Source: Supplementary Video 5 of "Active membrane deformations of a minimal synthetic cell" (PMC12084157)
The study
The authors build a cell-free minimal model of a cell. They enclose short stabilised microtubules, kinesin motor tetramers, the crosslinker anillin and ATP inside giant unilamellar lipid vesicles (mean radius about 25 µm). The crosslinker gathers the microtubules into bundles, which the motors extend. They film the membrane and the microtubules together.

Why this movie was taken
It is a close-up of a small part of one vesicle, showing the membrane and the nearby microtubules at higher detail than the whole-vesicle movies. The vesicle contains 0.8 mg/ml microtubules, 120 nM kinesin and 1.5 µM anillin. Confocal fluorescence, single panel: microtubules in white, membrane in red. There are 21 frames; the printed clock (m:s) runs from 00:00 to 00:50, or about 2.5 s per frame, although the caption gives 2 s. A white bar at the lower right is probably a scale bar; its length is not stated for this movie. Frames are small (81 by 87 pixels) and the red background is noisy.

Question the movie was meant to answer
How do the microtubules and the membrane next to them behave over time, and is the local membrane shape related to where the microtubules are?

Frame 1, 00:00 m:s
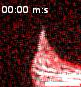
This is a cell stripped to a few parts: stabilised microtubules, kinesin tetramers, anillin and ATP inside a lipid vesicle. Anillin gathers the filaments into bundles. Each kinesin tetramer can grip two microtubules, and as its motor heads walk, it slides antiparallel filaments apart, so the bundle lengthens. In a closed vesicle, a growing bundle must eventually buckle, bend along the wall or push the membrane outward, while membrane tension and bending stiffness push back. The movie asks whether local membrane shape follows the microtubules.

At the start, the membrane is already far from the smooth curve of a relaxed vesicle. It is drawn into a tapering protrusion, broad at the base and narrowing to a tip. Microtubule signal is densest in thick, roughly parallel bundles in the vesicle body; some strands seem to bend near the base, and weaker signal continues along one flank almost to the tip. The membrane shoulder on the other side shows mostly lipid signal. This overlap fits a thin bundle holding the protrusion out from inside, probably loaded by motor-driven extension. One frame cannot show whether it is growing, stalled or retracting, and at this resolution filaments and membrane at the tip cannot be separated.

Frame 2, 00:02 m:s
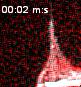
The protrusion is being drawn out: within about 2.5 s its filament-bearing tip advances by roughly 7 µm, its neck narrows, and the membrane on the flank that carried the filaments moves inward. The tip moves outward while the base recedes, so simple drift of the vesicle cannot explain it. The images are projections through depth, so a tube cannot just slip into one focal plane, though turning of the vesicle in depth could contribute.

Microtubule signal still reaches the tip and is strong there, supporting a bundle that pushes from inside. Membrane tension would then pull the lipid close around it, turning a broad cone into a tapering sleeve. The dense bundles in the body have shifted away from the protrusion, and one strand curves along the wall at its base, so the filament network and membrane seem to rearrange together.

Kinesin sliding probably supplies the force. The tip moves at about 3 µm/s, several times the roughly 0.6 µm/s of one kinesin-1 motor (PMC11526910), so either many sliding overlaps add up along the bundle or a buckled bundle also releases bending energy.

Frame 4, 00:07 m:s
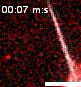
The cone has collapsed into a long, nearly straight tube with a filament core: membrane and microtubule signals now run together along its whole visible length. By 00:05 the outer part was already slender and reached beyond the field while the base stayed broad; by 00:07 the base had narrowed too and had shifted sideways, tilting the tube. The whole-vesicle movie of this same vesicle (Supplementary Video 1) keeps the tip in view and shows that the growth is real: the tip advances about 16 µm farther between 00:02 and 00:07, while lipid specks outside hardly move. Its outer end stays faint, so the filaments there are probably still sparse.

This is what tension does to lipid held out at a point: it draws the membrane into a narrow tube. In other vesicles, the holding force stays nearly constant once a tube forms (PMC10744658), so further extension probably costs little extra force. The straightness fits a bundle stiff enough not to buckle, though tension straightens tubes too. Because the tip itself advances, withdrawal of the body alone cannot explain the lengthening; extension of the bundle by kinesin sliding is likely, with elastic release as a possible helper.

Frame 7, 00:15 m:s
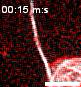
The vesicle now shows two outcomes of bundle pressing on membrane, side by side. Where a bundle points outward it fills a narrow tube; beside it, bundles arc beneath a rounded shoulder, probably deflected by membrane tension and curvature.

The body came back into view between 00:10 and 00:15, and the tube's base shifted sideways with it while a lipid speck outside moved much less, so the vesicle itself was translating or turning. Kinesin-driven rearrangement inside could cause this, as could flow. The tip is out of view here, but the whole-vesicle movie shows it still moving outward, with filament signal rising several-fold in the outer tube, as if more microtubules are being fed along it.

The tube is no longer straight: it curves by 00:12, and at 00:15 filament-dense stretches are separated by lipid-rich ones, one lying at the bend. The core therefore looks less continuous than at 00:07. Short microtubules sliding apart could leave thin, flexible links. Sideways drag on the swept tube may add to the curve.

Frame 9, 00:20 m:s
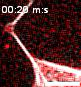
The tube folds at a weak point in its filament core. By 00:17 the gentle curve has become a kink, and by 00:20 a sharp elbow separates two nearly straight, microtubule-rich arms. The elbow is swollen with lipid and poor in filaments, and it is probably the lipid-rich stretch I noted near the bend at 00:15. Such a hinge favours a real gap or thin link, since sideways drag alone should give a smoother curve. The arm between the vesicle and the elbow lengthens from about 16 to 21 µm between 00:17 and 00:20, so this part of the tube is being pushed outward, not shortened. Kinesin sliding probably both thrusts this arm and thins the overlap at its end, while drag and tension on the outer tube resist. The core then buckles where few microtubules overlap, and the near arm drives the lipid-rich elbow outward into a blunt point.

At the base, the rounded shoulder flattens as a bundle comes to lie along it. By 00:20 bundles line both flanks and converge on the tube, so the membrane becomes a straight-edged cone: local shape follows the filaments closely.

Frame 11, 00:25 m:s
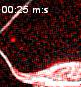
The open cone closes into a narrow neck as its two fans of bundles swing together. By 00:22 the strands that lined opposite flanks meet just inside the base, and by 00:25 they run side by side through a longer waist before splaying again in the body. Membrane tension could squeeze them together, and anillin could hold them once they touch; rotation of the vesicle may also contribute, since the base swept sideways while the outside lipid speck shifted much less and in another direction.

The tube now also bends where it meets the neck. Unlike the lipid-rich elbow, this bend is smooth and filament-rich, which suggests a continuous bundle flexing elastically. Extra lipid sits on its inner side, as expected if taut membrane cuts the corner.

The shoulder was largely lipid at 00:22; by 00:25 it bulges over an arched bundle, so membrane shape again follows the filaments. The elbow has left the field, but the whole-vesicle movie shows that the tube stays continuous through it and that a faint side branch, about 10 µm long by 00:25, is growing outward from it. The near arm's bundle probably pushes this new tube out at the hinge.

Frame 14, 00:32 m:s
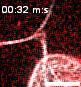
The branched tube reels in: its three-way junction slides toward the vesicle and comes to sit on a short stalk. At 00:30 two tubes enter the field, the near arm rising from the body and turning outward at a new bend, and the outer arm running above it. The whole-vesicle movie shows that they join beyond the field at the elbow, where the side branch continues outward. By 00:32 the junction lies close to the body. The path from vesicle to junction has shortened from about 44 to 12 µm, and a lipid-rich patch fills the meeting point. The arm that now extends sideways is this branch, probably lengthened by part of the former near arm.

The outer and near arms left the elbow on the same side, so membrane tension along both would pull the junction toward the vesicle. This saves tube length and is much faster than kinesin walking. A three-dimensional view of this vesicle at this moment (Supplementary Video 2) keeps the arms joined from every angle, which argues against a crossing at different depths. In other tube systems, raised tension makes such junctions swell (PMC11900186).

At the base, bundles now fan out directly from the tube, one lining a straight flank and others spreading beneath a rounded shoulder. The long waist seen at 00:25 has gone, so any hold by anillin was brief.

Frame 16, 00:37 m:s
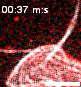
The outer tube straightens onto a stiff core while the side arm moves its root to the vesicle. By 00:35 the bend in the stalk is gone and the stalk has lengthened from about 12 to 18 µm. A thick bundle runs from inside the vesicle through the neck into the tube, and by 00:37 inner and outer parts have tilted together. This suggests one stiff core spanning the neck, probably pushed outward by kinesin sliding or released from bending.

At 00:35 the side arm still joins the tube, curving back at an acute angle to the stalk. By 00:37 it reaches the vesicle's shoulder, thinner and more broken in filament signal. Tension along both the side arm and the stalk would draw their junction toward the body, so it probably slid down the stalk and opened into the vesicle, turning one branched tube into two separately rooted ones. A lipid-rich patch remains on the tube near the old meeting point, so breakage and reattachment between frames cannot be excluded, nor can overlap with the shoulder in projection.

At the base, the membrane arches over a thick curved bundle on one flank, while the lipid-rich flank opposite curves inward toward the tube.

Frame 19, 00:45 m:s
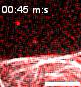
The vesicle wall flattens while the tube folds down toward the body. Over about 5 s the tube tilts from steep to almost in line with the adjoining wall, and the bundle inside its root turns with it, supporting the stiff core spanning the neck. By 00:42 this bundle meets another at a fork, one arm entering the tube and the other running along the body's flank. The notch of outside space between them then appears filled: the neck may have opened into a broad cone, or the tube may overlap the body in projection.

The far shoulder steepens into a filament-lined corner at 00:42, opposite in sense to the tube's swing, so rigid in-plane rotation alone fails. By 00:45 the wall between shoulder and tube runs nearly straight above long bundles, probably stretched between filament-supported ends by tension. Kinesin-driven rearrangement could spread these supports, though out-of-plane turning could contribute.

At 00:40 the side arm meets the flank lower on the shoulder, then leaves the field. The whole-vesicle movie shows that it has not retracted: at 00:45 it leaves from a pointed corner of the body just outside this view, so the straight wall spans the roots of two tubes.

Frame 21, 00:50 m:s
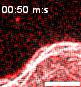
The vesicle wall bends into an S as its bundles rearrange beneath it. By 00:47 the wall had tilted but stayed fairly straight; by 00:50 one part arches into a filament-lined dome, while its flank descends into a concave bend. Tilting alone could come from vesicle rotation, but in-plane rotation cannot curve a straight wall. Bundle bending or kinesin sliding probably contributes, though turning in depth could also bring a different outline into this projected view.

A thick bundle now follows the steep flank and splays into strands under the dome, the outermost hugging the membrane. In the concave bend, lipid lies outside the filaments, as expected if taut membrane cuts the corner. The whole-vesicle movie shows that this bend is one side of a new filament-filled cone, drawn out just beyond the field at the corner where the side arm was rooted.

The first tube has left this view but not retracted: in the whole-vesicle movie it still rises, long and thin, from the wall beyond the dome. Over the movie, membrane shape broadly follows the bundles, with tension smoothing between them; correlation alone does not show which drives which.

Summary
In this minimal cell, anillin bundles short microtubules, kinesin slides them apart, and the closed lipid membrane resists with tension and bending stiffness. This vesicle never settles during the 50 s. At 00:00 the membrane forms a tapering protrusion with microtubules almost to its tip. By 00:07 it is a long, straight tube with a filament core; the whole-vesicle movie of the same vesicle shows its tip advancing at about 3 µm/s. The tube curves by 00:12 and folds at a filament-poor elbow by 00:20, and a side branch then grows from that elbow outside this field. By 00:25 the tube bends smoothly at the neck, where bundles converge. By 00:32 the three-way junction has slid close to the body; by 00:37 the side arm reaches the vesicle wall, while the main tube straightens over a bundle that continues into the vesicle. By 00:45 the main tube has swung down and the wall lies nearly straight; by 00:50 the wall bends into a filament-lined dome and a concave flank, with both tubes persisting or re-extending outside the field. Kinesin sliding probably drives much of this, with elastic recoil, membrane tension, vesicle turning and flow as possible contributors.

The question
The movie answers partly. Local membrane shape is clearly related to microtubule position: filaments fill the tube at 00:07, run through the bent neck and arch beneath the shoulder at 00:25, enter the tube's root at 00:37 and line the dome at 00:50. Over time, bundles and membrane rearrange together within seconds. The match is looser at lipid-rich flanks (00:00, 00:37) and in concave bends (00:25, 00:50), where the membrane seems to span between filament-supported parts. Cause is not measured: bundles may push the membrane, or the membrane may bend and gather bundles. The advancing filament-filled tip favours pushing, and in the authors' simulations (Supplementary Video 9) active filaments inside a membrane have their ends at its corners. Projection through depth, a moving vesicle and no motor-free comparison leave the balance open.

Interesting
1. The tube folded at a lipid-rich, filament-poor elbow (00:20), whereas the filament-rich bend at 00:25 stayed smooth; the elbow then sprouted a side branch in the whole-vesicle view. Gaps in the core may act as hinges where the inner bundle pushes out a new tube. Moderate confidence, since force and motor positions are not seen. Test: fast volumetric imaging, asking whether low filament signal precedes kinking and branching, with anillin and microtubule length varied.

2. The three-way junction moved to within about 12 µm of the vesicle by 00:32, and by 00:37 the side arm met the vesicle wall. A branched tube may thus become two separately rooted tubes as tension slides the junction home. High confidence that the arms were joined at 00:32, where the three-dimensional view keeps them joined from every angle; moderate confidence for sliding over breakage. Test: faster z-stacks, plus photobleaching one arm to see whether lipid exchanges across the junction.

3. Lipid lies outside the bundles in concave bends (00:25, 00:50), as if taut membrane cuts corners. Moderate confidence for the pattern, low for tension as the cause. Test: change tension osmotically or by micropipette and measure the membrane–bundle gap against curvature, with and without ATP.

